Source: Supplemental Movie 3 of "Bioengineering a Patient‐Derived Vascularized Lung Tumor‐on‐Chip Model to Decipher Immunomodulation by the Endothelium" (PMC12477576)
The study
The authors build a microfluidic chip in which a tube lined with human lung endothelial cells runs through a collagen I gel. Other cells of the tumour environment can be embedded in the gel around the tube, and the authors study how these cell types and the endothelium affect each other.

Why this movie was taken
It is part of the description of a chip made with four primary cell types from one lung cancer patient (patient #14). This movie shows the collagen gel, in which lung cancer cells, cancer-associated fibroblasts and CD8+ T cells from the tumour are embedded; the microvessel is shown in a separate movie. No drug treatment is described. It is greyscale transmitted-light (phase-contrast) imaging with no fluorescent marker, so cell types are not colour-coded. Single panel, 100 frames, clock printed from 0 to 495 min, so about 5 min per frame. Imaging began after the endothelial cells had adhered. Scale bar 50 µm.

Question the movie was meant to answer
What do the cells embedded in the gel look like, and how does each behave over several hours?

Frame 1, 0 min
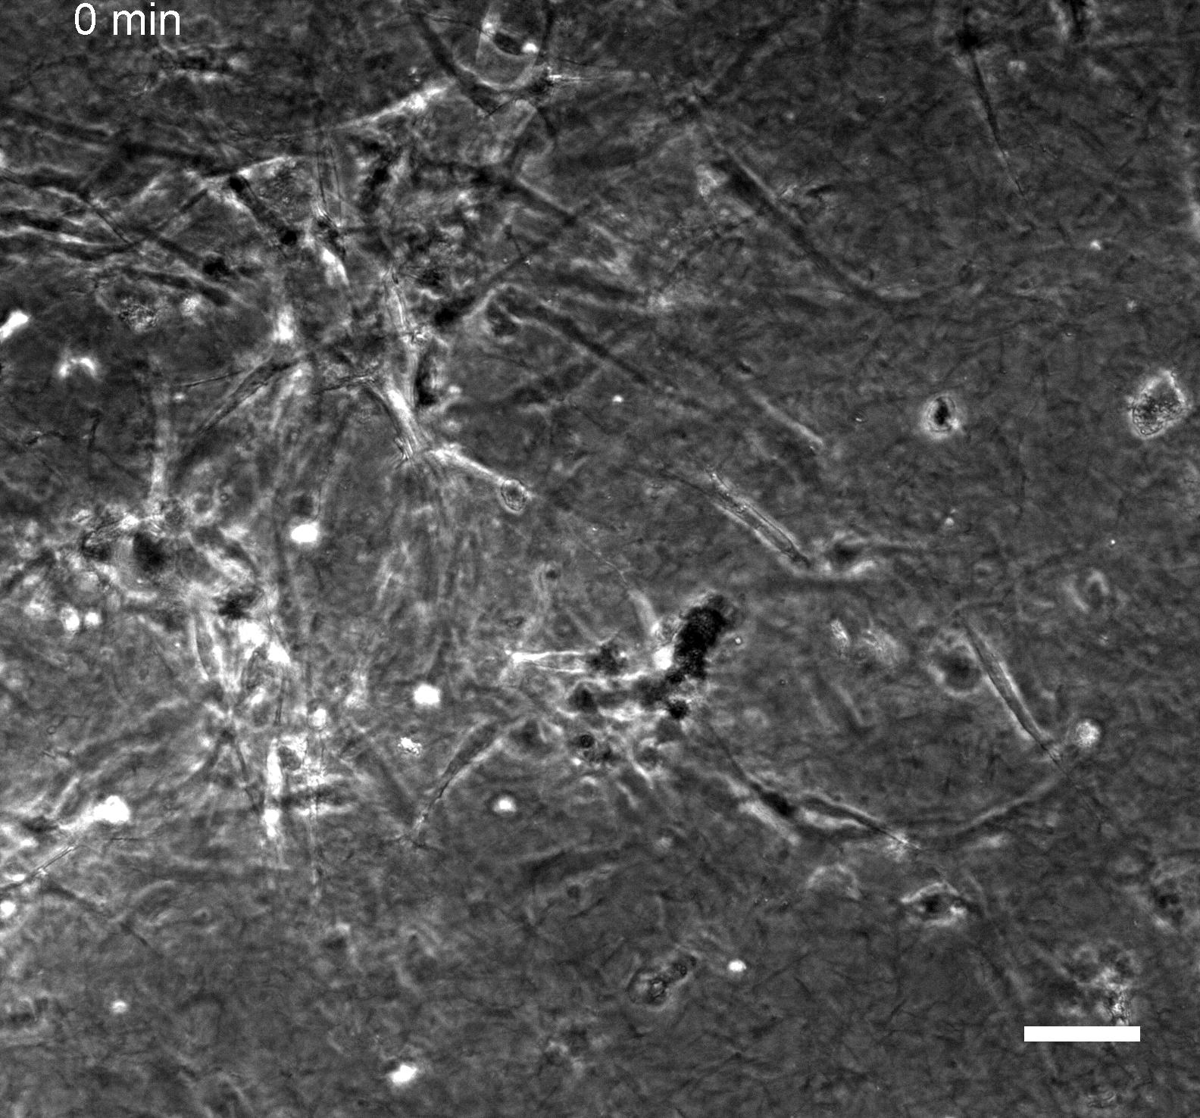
This patient-derived tumour stroma consists of lung cancer cells, cancer-associated fibroblasts (CAFs) and tumour CD8+ T cells embedded in collagen I. In other 3D gels, CAFs grip fibres through integrins and pull with actomyosin, aligning and compacting the matrix. T cells instead crawl amoeboidly through the pores with little adhesion, and cancer cells tend to stay rounded or clustered. Without labels, I can assign cells only by shape here, and movement over the coming hours will test those guesses.

The CAFs have already spread and built a network: long spindle cells, many around 100 µm or more, cross and converge on shared nodes in the denser half of the gel, while single spindles lie in the sparser region. Such elongation means they have had time to adhere and polarise, and the streaked texture fanning from one node suggests collagen or thin processes under tension, though a still frame cannot show force. The compact, roughly 10 µm refractile bodies scattered among them are probably T cells, although rounded dying cells could look alike. Larger rounded or granular cells, about 15–25 µm, are probably cancer cells. The dark clump where several processes meet may be a tumour-cell aggregate, debris or pigmented material carried over from the lung tissue.

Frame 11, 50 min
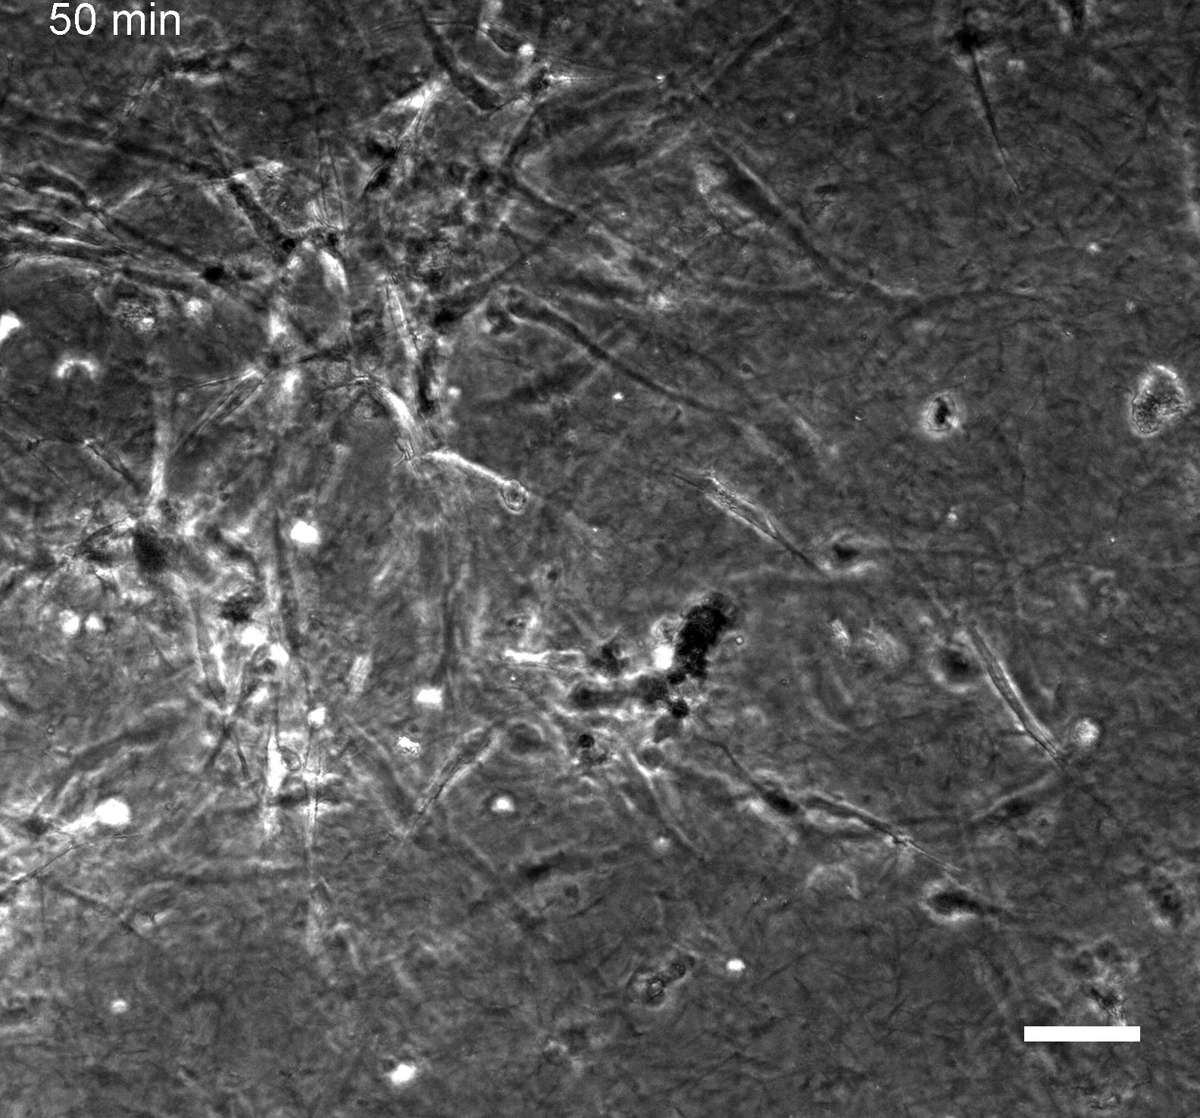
The CAFs are the active population in this interval, remodelling their protrusions while their overall network stays put. Below the dark clump, a spindle cell pushes its thin tip roughly 20 µm farther into the sparser gel. The neighbouring curved process loses its link on that side and gathers into a thicker body nearer its far end, as if one adhesion released and the cell shortened. In the dense region, a slender process becomes distinct leading to a node, while another strand higher in the network shortens or leaves focus. Steady extension with local release, over tens of minutes, fits actin-driven protrusion coupled to integrin adhesion turnover and actomyosin pulling. The matrix shows no clear bulk compaction.

Most of the compact bright bodies stay in place. T cells in other collagen gels often move several micrometres per minute, so calling these probable T cells now looks weaker: they may be arrested T cells, or dying cells or debris. The larger rounded, probable cancer cells also stay put.

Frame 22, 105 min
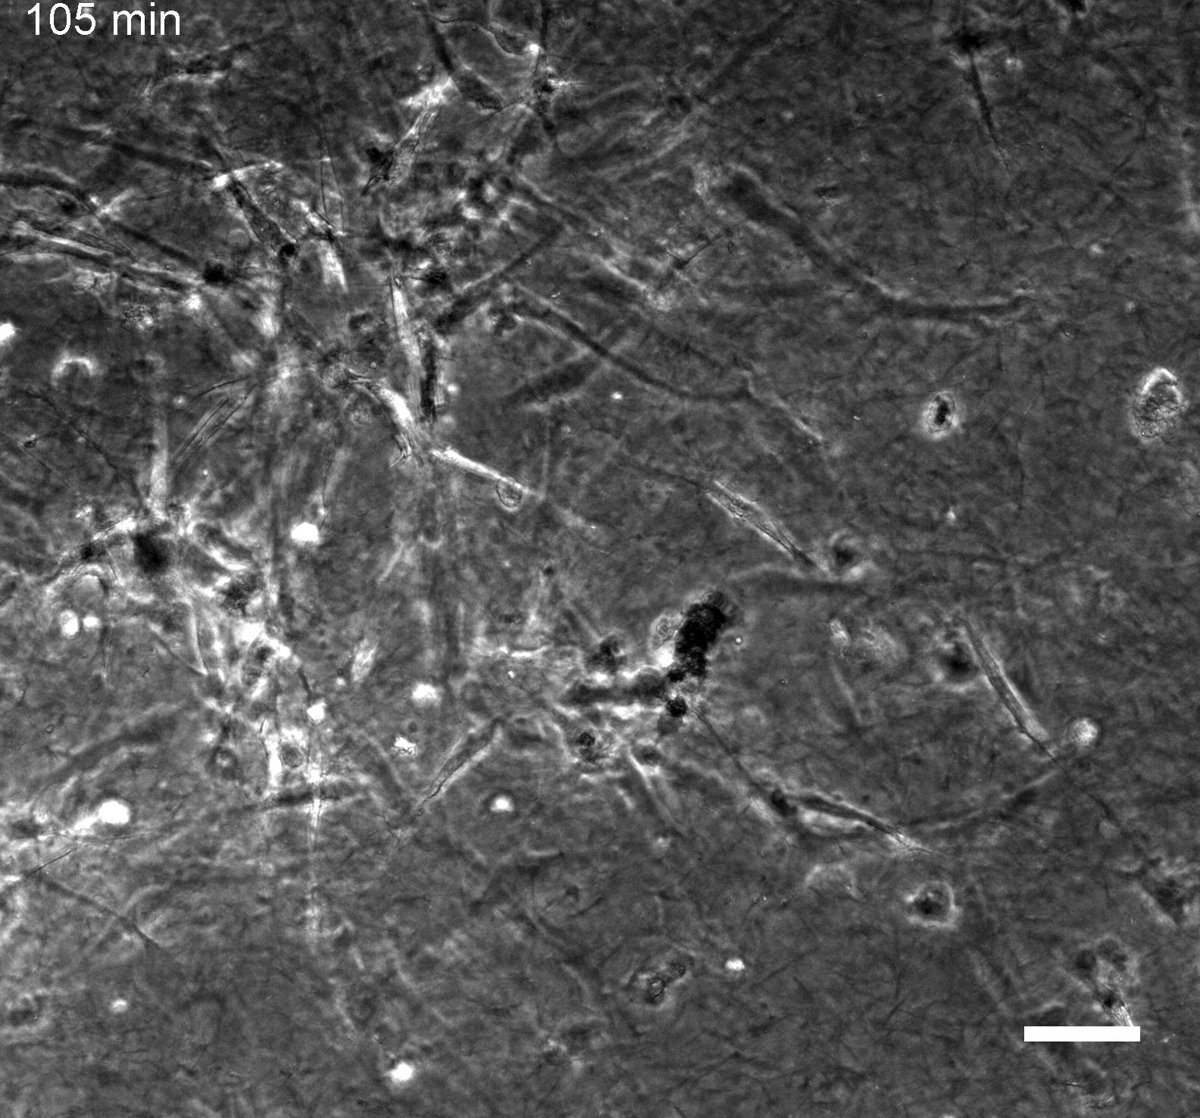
The CAFs keep probing and repositioning along the gel, with extension in some cells and retraction in others. To the right of the dense network, two long spindles push their leading processes roughly 20 µm or more into sparser collagen, and one also thickens along its length, perhaps as cytoplasm moves forward (a focus shift could contribute). Below the dark clump, the tip that had advanced now draws back by 10–15 µm, while its curved neighbour re-extends until the two form a continuous arc again. The earlier loss of that link was therefore reversible, consistent with protrusions repeatedly making and releasing integrin adhesions.

Beyond that arc, a short elongated cell shortens its tail and is round by about 90–95 min. It has probably released its grip; entry into mitosis or early death could look similar, and its type is uncertain.

The compact bright bodies have hardly moved, further weakening their reading as crawling T cells. One beside the dark-centred node is not quite still, though: from about 60 min a thin, changing process lies against it, belonging either to that cell or to a thin neighbour. Because the bodies keep their spacing, the gel shows no obvious bulk compaction.

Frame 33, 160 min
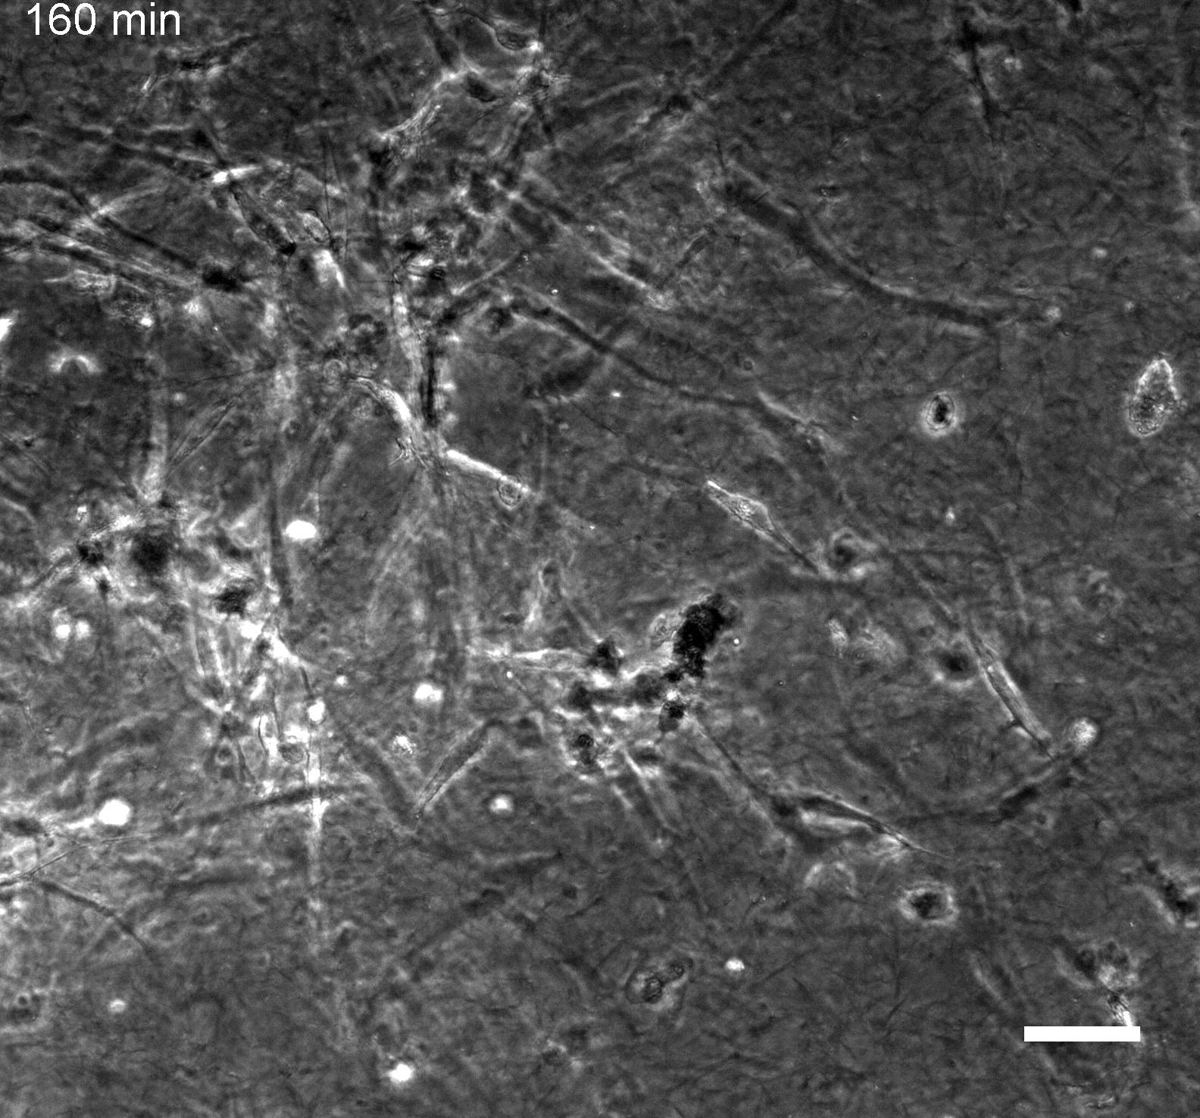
The CAFs keep reshaping where they sit rather than migrating through the gel. Right of the dense region, one slender spindle gradually draws in its cytoplasm, becoming a shorter, broader body with a pointed upper end while its opposite end stays held. This is probably actomyosin contraction after adhesion release at one side; in fibroblasts in other collagen gels, such on-the-spot extension and retraction is itself what loads the matrix (PMC2764386). Its neighbour beyond does the reverse: a thin strand now runs some 40 µm from it back toward a long spindle higher in the gel, as if the two are linking, though part of that strand may simply have come into focus.

The curved process on the arc below the dark clump thins in its middle and regathers near its far end, a second round of the cycle seen earlier.

The large granular cell at the margin, probably a cancer cell, becomes teardrop-shaped without leaving its site, so it is deformable but not invading. The rounded cells near the arc stay single, giving no evidence of division.

The compact bright bodies do not crawl, but the one beside the dark-centred node now carries a pointed, loop-like outline some 12 µm tall, distinct from about 130 min. If the loop is its own, this cell is alive and probing from a fixed spot; a thin neighbouring cell remains possible.

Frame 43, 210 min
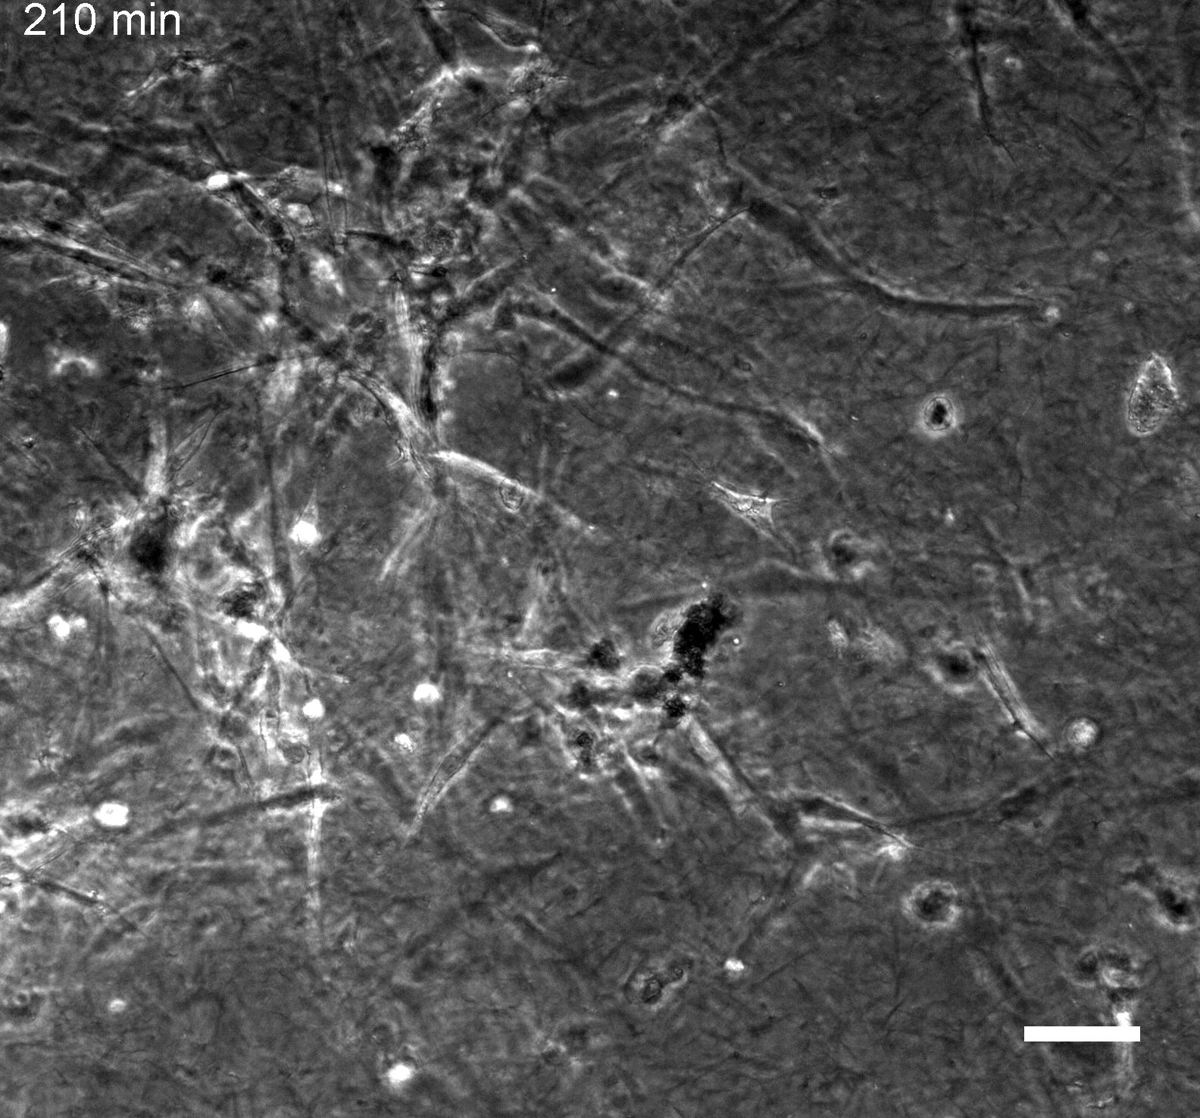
The CAFs keep extending and withdrawing, with at least one polarised cell shortening markedly. Right of the dense region, the spindle that had begun drawing in its cytoplasm keeps pulling up its lower tail, its main body falling from about 65 to 35 µm and becoming angular with several short points. Its upper end barely moves, so the lower adhesions probably yielded to actomyosin pulling while the upper ones held. The long strand to its neighbour is now only faint, so that link either released or was partly a matter of focus.

Below the dark clump, the arc cell draws its far tip back about 20 µm and its process nearest the clump broadens, while the curved neighbour stretches out toward it again. From about 185 min a dark process also runs some 50 µm from the arc down to a compact body in the open gel, the longest new extension here if it belongs to the arc cell.

In the network, a roughly 35 µm process becomes distinct below the central node by 175 min and persists, suggesting protrusion, though a focus shift could contribute. The probable cancer cells keep their sites. Two neighbouring compact bodies beneath the dark-centred node draw together and overlap, while the body with the loop-like outline keeps it; none of them crawls away.

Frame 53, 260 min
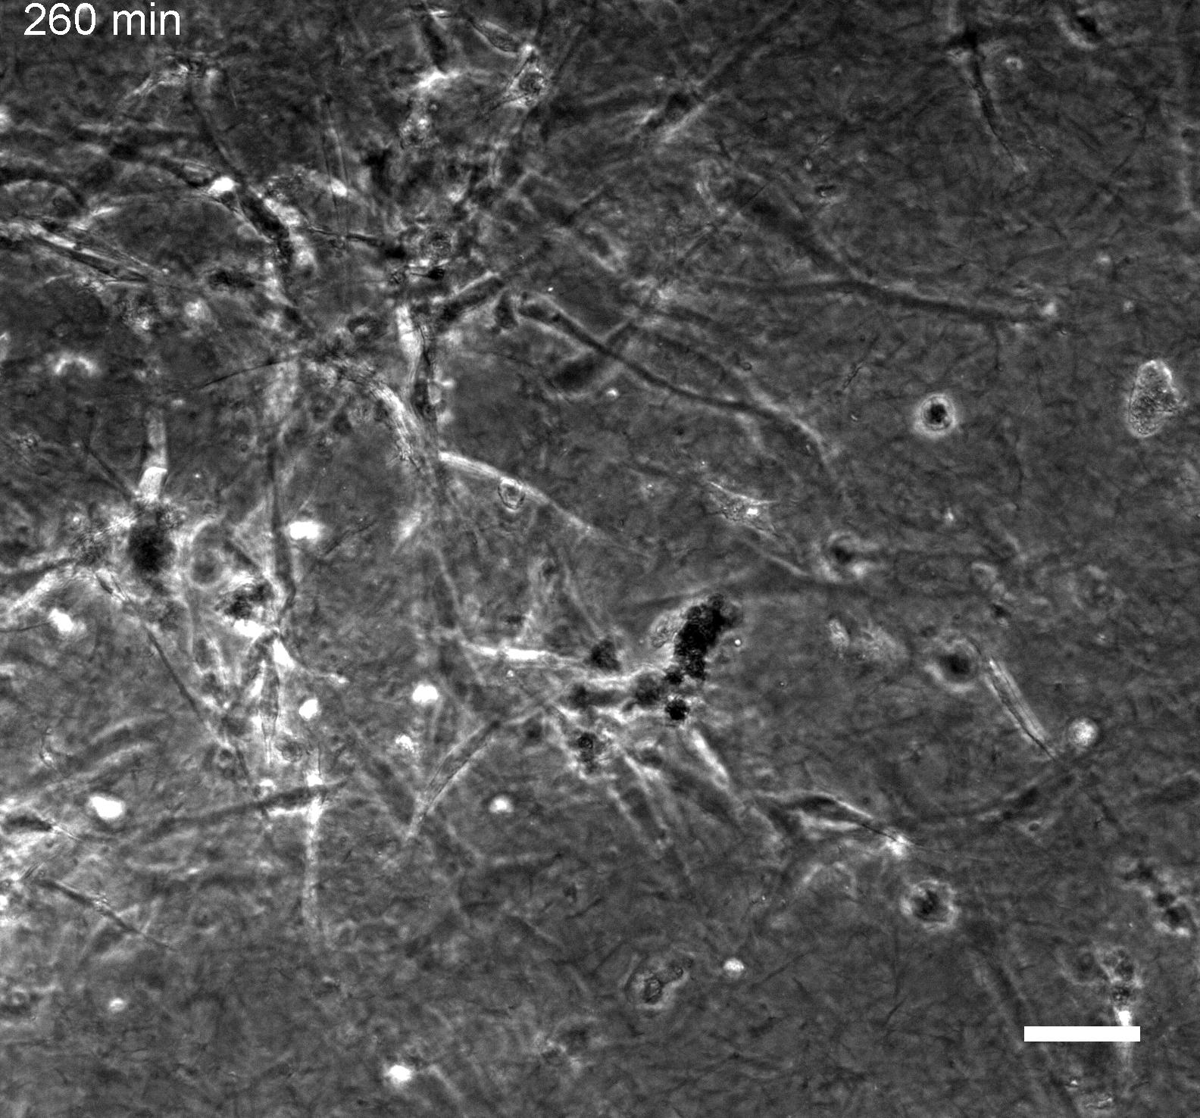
The CAFs are still cycling between grip and release, and the clearest release is at the dark-centred node. There, a slender looped process about 40 µm long is reeled in between about 210 and 235 min, alongside a thick process that was already present and stays, and its material ends as a blunt, bright cap on that process. Withdrawal at around 2 µm per minute would fit collapse of a protrusion whose integrin adhesions let go. The process below the central node also draws in its far tip by nearly 20 µm, leaving a short, thick stub.

Another CAF below that node does the opposite, holding its rear while its thin leading end reaches some 60 µm past the small round body beside it by 260 min.

Below the dark clump, the arc's downward process fades toward its far end, but its base and the main body persist. To the right, the CAF that had contracted loses contrast and becomes streaky, which could be re-spreading, early damage or a focus shift. Near the lower margin, a long process that was already faintly outlined grows darker; a focus shift could do this.

The probable cancer cell's pointed end becomes blunt again, so its deformation was reversible and did not lead to invasion. Most compact bright bodies remain fixed, and the loop-like outline beside one weakens.

